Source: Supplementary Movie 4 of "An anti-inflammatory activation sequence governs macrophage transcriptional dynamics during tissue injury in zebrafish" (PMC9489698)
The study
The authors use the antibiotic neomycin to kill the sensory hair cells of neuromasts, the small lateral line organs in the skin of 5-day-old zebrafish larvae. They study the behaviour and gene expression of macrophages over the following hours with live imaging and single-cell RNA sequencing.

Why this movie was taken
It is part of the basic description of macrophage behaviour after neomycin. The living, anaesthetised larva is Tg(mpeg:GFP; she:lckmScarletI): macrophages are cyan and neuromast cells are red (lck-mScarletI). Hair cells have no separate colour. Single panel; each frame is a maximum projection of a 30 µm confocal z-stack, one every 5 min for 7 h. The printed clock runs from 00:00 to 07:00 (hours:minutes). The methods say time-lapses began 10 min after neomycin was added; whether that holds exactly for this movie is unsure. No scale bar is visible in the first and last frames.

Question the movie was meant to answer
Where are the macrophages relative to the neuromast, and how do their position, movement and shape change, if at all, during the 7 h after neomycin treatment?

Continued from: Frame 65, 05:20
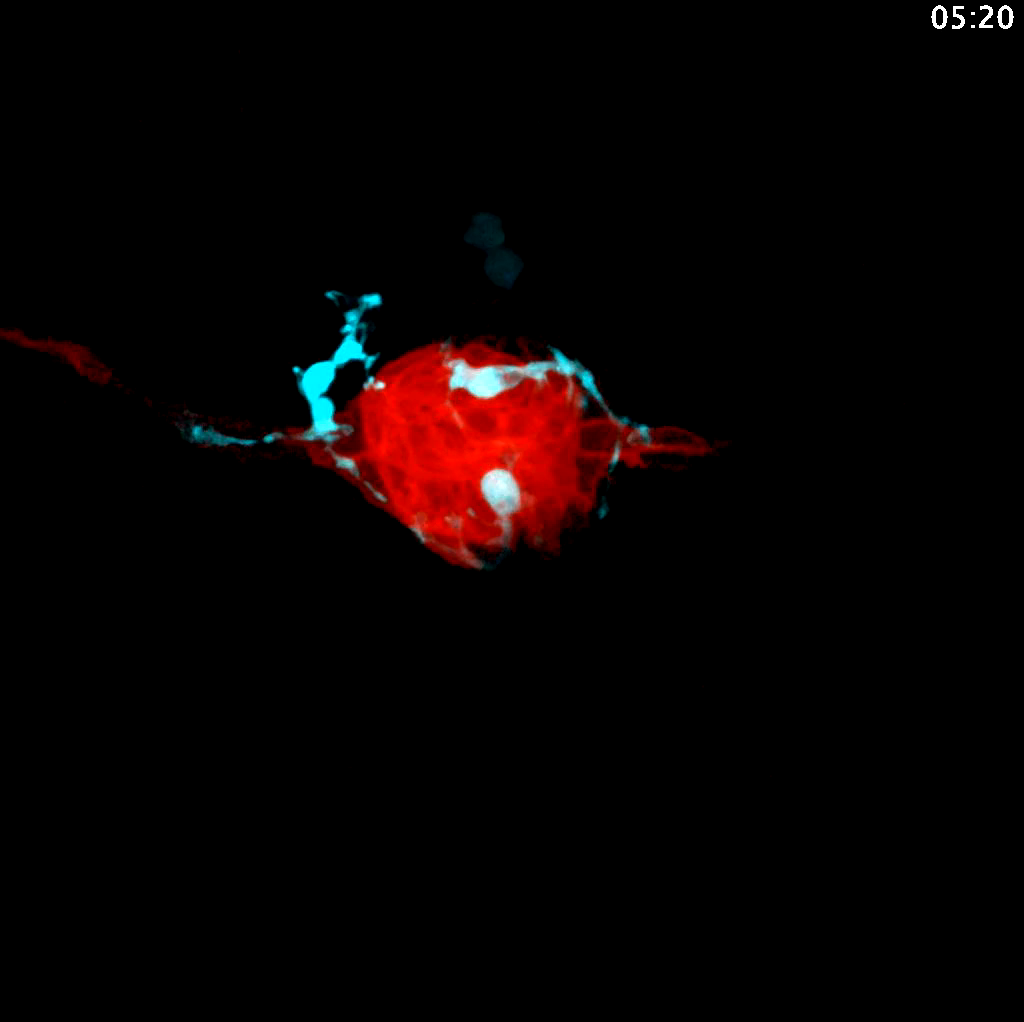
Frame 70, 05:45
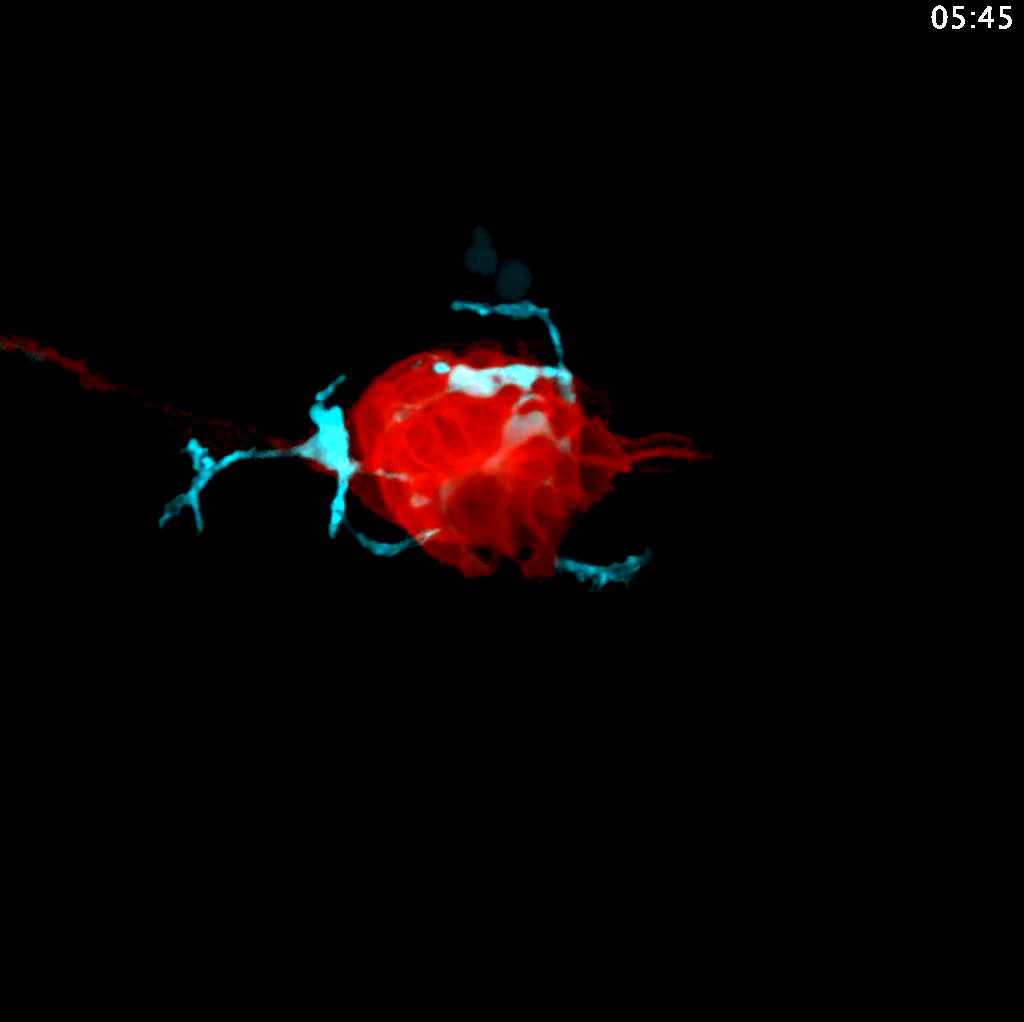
The resident macrophages become mobile again, so the fixed posts I described at 05:00 were temporary. The lower resident swells and curls thin processes around a rounded, cell-sized part of the organ by 05:35, like an open cup. By 05:40 it lets go and glides toward the upper resident, leaving that rounded profile behind, so the embrace probably ended without engulfment. The wrapped cell could be living, perhaps a support cell, but its identity is unknown. By 05:45 a new small arc caps the moved cell.

The upper resident reaches the interneuromast strand again at 05:35, then pulls back into a thick knob at the rim; a long arm next extends into the skin beside its own margin. The skin neighbour's outer arm beads and shortens while its bulk slides to the strand junction, sending branches outward and over the organ. Another process appears at the lower margin, its owner unclear. This redirection fits surveillance more than renewed recruitment. The organ persists, though its lower edge looks more lobed.

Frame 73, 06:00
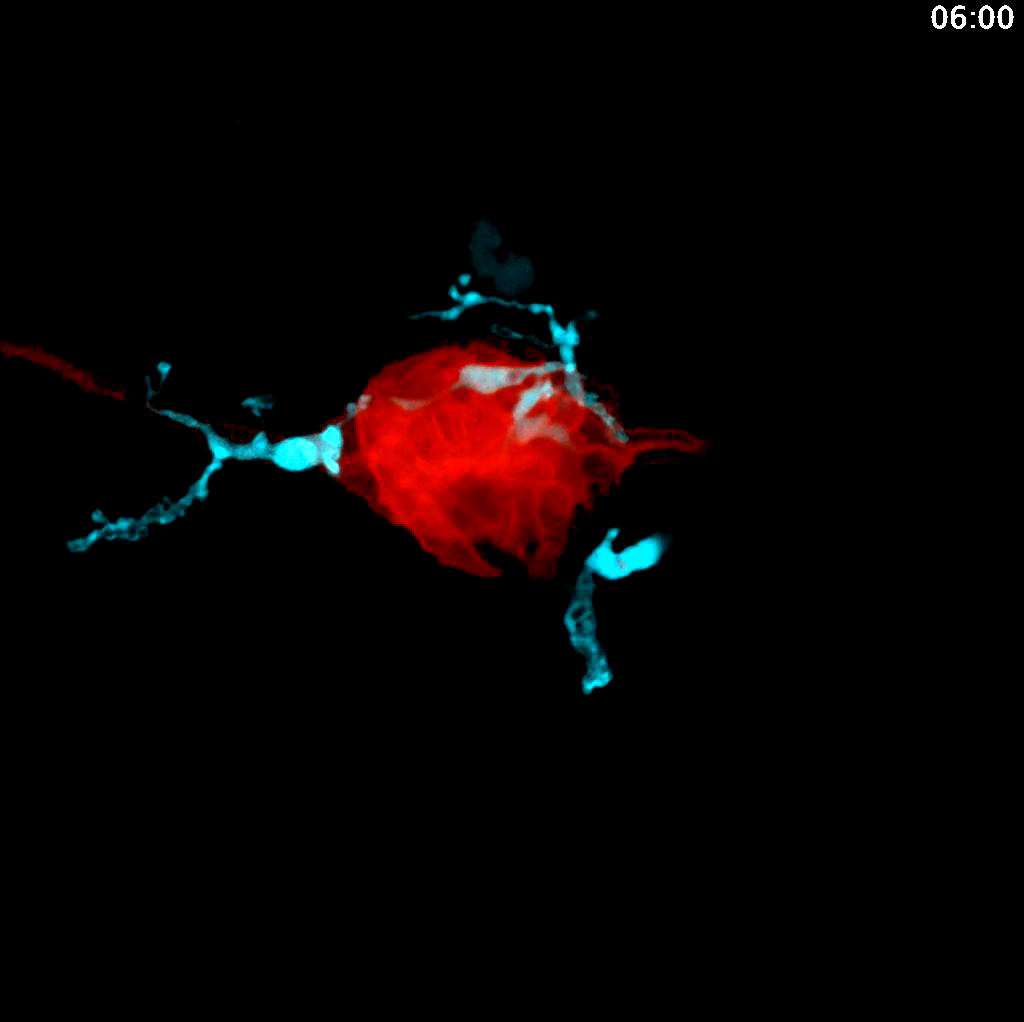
The macrophages continue to visit the organ briefly from the surrounding skin. The process of unknown ownership at the lower margin proves to belong to a separate macrophage: by 05:50 it loops back toward the organ's edge, and by 05:55 it reaches over the edge as thicker cytoplasm appears behind it. By 06:00 the cell has let go, shows a thick body just outside and sends a new perforated arm the other way, into skin. Sampling and then redirecting within ten minutes fits patrolling better than capture.

The skin neighbour reverses too. It withdraws its processes from the organ, stretches along the interneuromast strand by 05:55, then gathers into a rounded body farther out, leaving a thin contact at the rim.

Both residents keep their bodies in place. The upper one branches in skin and again reaches toward the opposite strand; the other's small arc opens into branches, so that was probably another passing cup. The organ persists, though the gaps in its lower edge look wider, from cell rearrangement or a changed projection.

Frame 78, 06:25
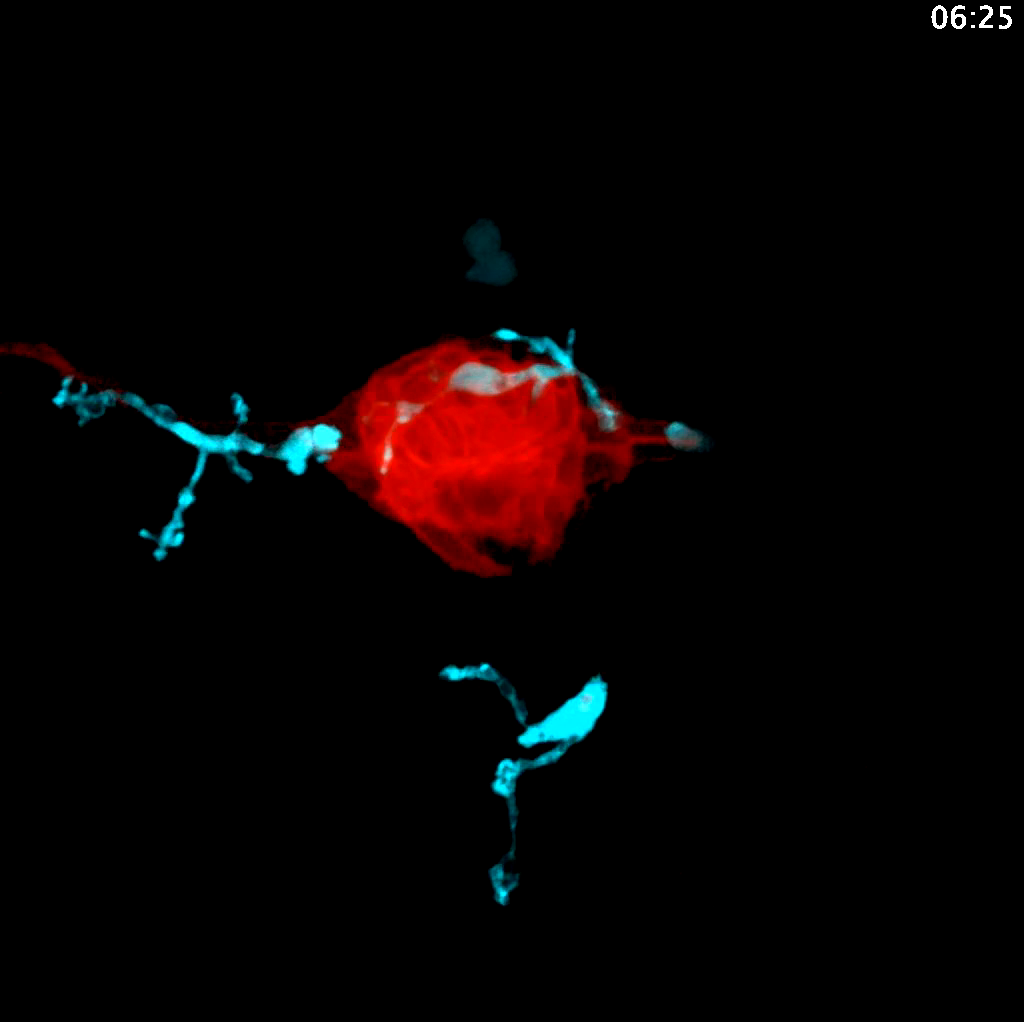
The macrophages thin out around the neuromast, after one last check in at least one case. The lower-margin cell keeps its body in place while a new arm grows back along the organ's edge, reaching the interneuromast strand junction by 06:15. It withdraws that arm by 06:20, then moves more than half an organ diameter into the skin within five minutes and branches there. Slow sampling followed by rapid relocation fits patrolling and gives no sign of capture.

The resident nearer the same junction draws up toward the rim, and by 06:25 its body no longer shows inside. Because mpeg:GFP spreads onto the strand at 06:20 and forms a separate blob farther out by 06:25, it probably left that way, although a visitor on the strand or merging with the upper cell could look similar. The remaining resident sends a beaded arm down the opposite inner margin. The skin neighbour lengthens its outer arm along the other strand but keeps a knob near the rim. The organ persists, its lower gaps no wider.

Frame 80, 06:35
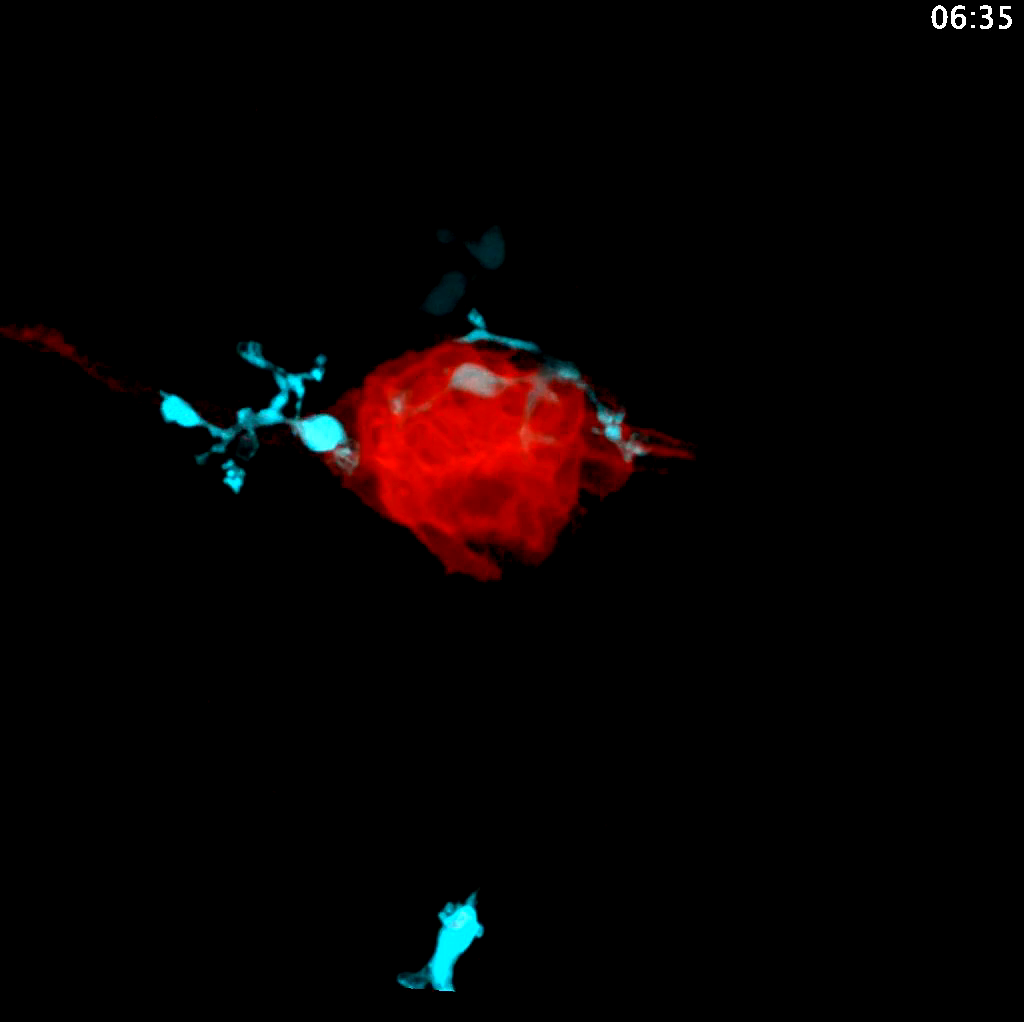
The macrophages trade places between patrol and contact: one heads out of the imaged area, while two others redirect their sampling of the organ. The lower-margin cell departs in steps. By 06:30 it has shortened the arm pointing back toward the neuromast while its outward process thickens and spreads a broad tip. By 06:35 its body has jumped almost an organ diameter to the edge of the imaged area. Front anchoring followed by rapid rear pull-up fits contraction-driven migration.

The skin neighbour does the opposite. It shortens its outer arms, rounds up at the strand junction and lays a fine, lacy foot over the rim.

The remaining resident keeps its body still but swaps sides, withdrawing its beaded arm and growing a new one into the organ by 06:35. Another of its arms forks at the opposite junction. The separate blob there is gone by 06:30, consistent with the second resident having left, though it may have been drawn back into this arm. No shelled targets appear, and the organ persists.

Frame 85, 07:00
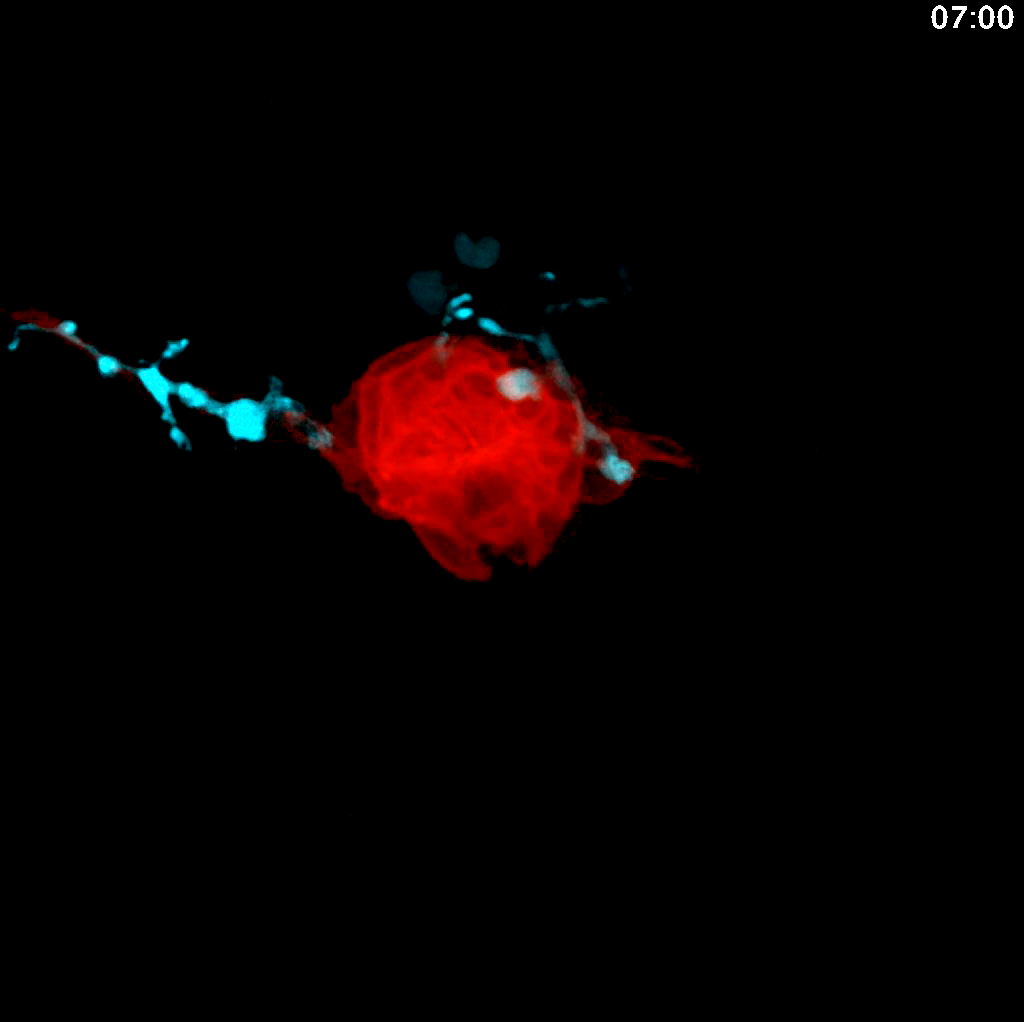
The macrophages end the movie on surveillance around a neuromast whose labelled framework persists with a notched lower edge, and only one cell body still lies over it. The skin neighbour releases its foot from the rim by 06:40 and extends more than an organ diameter along the interneuromast strand. Its rounded rear pulls clear by 06:45, but instead of leaving it stays on the strand, branches, and sends a fine foot back toward the organ at 06:50 and again by 07:00.

The resident's inward arm lengthens deep across the organ by 06:45, then is withdrawn by 06:55, while its rim arm probes past the opposite junction and shortens to a knob. This long sweep without a shelled target suggests sampling. The lower-margin cell is gone by 06:40, though a speck at the field edge at 06:55 suggests a macrophage nearby.

Across seven hours, rapid convergence and probable engulfment gave way to dispersal and intermittent patrol: mpeg:GFP overlies only about 3% of the organ now, against 47% at 02:00. A fading death signal could explain this, but hair-cell clearance or regeneration cannot be judged here.

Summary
Macrophages survey the skin with branched processes and can crawl into a neuromast when its cells are damaged. At 00:00 no macrophage body overlaps the organ, although one tip does. Two macrophages polarise and send processes over it by 00:15, and their bodies follow by 00:20. By 00:30 four macrophages have reached it, probably drawn by dying hair cells; other work also finds entry within 10–20 minutes of neomycin [PMC7820375]. From 00:50 they form mpeg:GFP shells around rounded targets. At 01:30 one inclusion lies within a cell body outside the organ and carries mScarletI signal, the best evidence for a phagosome holding neuromast material. A large sphere held for at least 50 minutes then loses its outline by 02:20, which fits digestion but could be release.

Macrophage coverage of the organ peaks at about 47% at 02:00, then falls to 35% at 02:35, 14% at 05:00 and 3% at 07:00, as macrophages leave along the interneuromast strands, return, and probe the rim. Later cups are brief and open again. By 07:00 one compact body remains over the organ and another cell patrols a strand. The labelled framework largely persists, though its lower edge is notched.

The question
Macrophages start outside, with one process tip overlapping the organ, converge within 10–30 minutes, change from slender and branched to compact, cup-bearing cells, and later alternate between residence, departure and short visits. The movie answers this clearly for position, movement and shape at this neuromast (00:00, 00:15–00:50, 01:30, 02:00, 02:35, 05:20, 07:00). It answers only partly why: hair cells are unlabelled, and neither the attracting signal nor the contents of most shells can be identified. This movie has no untreated control, but the study's Supplementary Movie 5 does: there a macrophage visits one untreated neuromast and leaves by about 15 minutes with none overlying it in later sampled frames up to two hours, whereas coverage of the neomycin-treated one rises from about 10% to a peak near 36% at about an hour. Brief visits therefore also occur without injury; the sustained crowd is what differs. In Supplementary Movie 2, labelled hair cells begin to shed debris at about 25–30 minutes on its clock and labelled material then appears in or against macrophages, which supports hair cells as the targets here. Maximum projection leaves entry and some contacts uncertain, and cells leaving the imaged depth could look like departures. Individual identities are sometimes lost between frames.

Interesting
1. Macrophages repeatedly arrive and leave along interneuromast strands. The strand cells, or the nerve alongside them, may guide migration; macrophages also crawl on these cells, and between them and Schwann cells, in another injury model [PMC9285731]. I am moderately sure of the pattern, less of the cause. Ablating strand cells or the nerve separately, then tracking recruitment, would test it.

2. One interneuromast strand extends more than an organ diameter from the organ at 00:55 but only about a third of one by 03:15, and the organ's lower edge is notched by 05:20 and 07:00. Cells could be retracting, dying or rearranging, but tissue tilting out of the stack is likelier for the strand: the opposite strand comes into view farther out over the first hour, and the shortened one reappears to over half an organ diameter within 15 minutes, by 03:30. My confidence in real loss is low. Deeper stacks, nuclear labels and a death reporter, with untreated controls, would decide.

3. Dim, rounded mpeg:GFP-channel bodies without processes appear in nearby skin from about 02:35, become clearer by 05:20 and are differently arranged at 07:00. These could be weakly expressing mpeg cells, such as metaphocytes, or autofluorescent cells, rising into the imaged depth. I am unsure. Spectral imaging and a second macrophage marker would distinguish them.

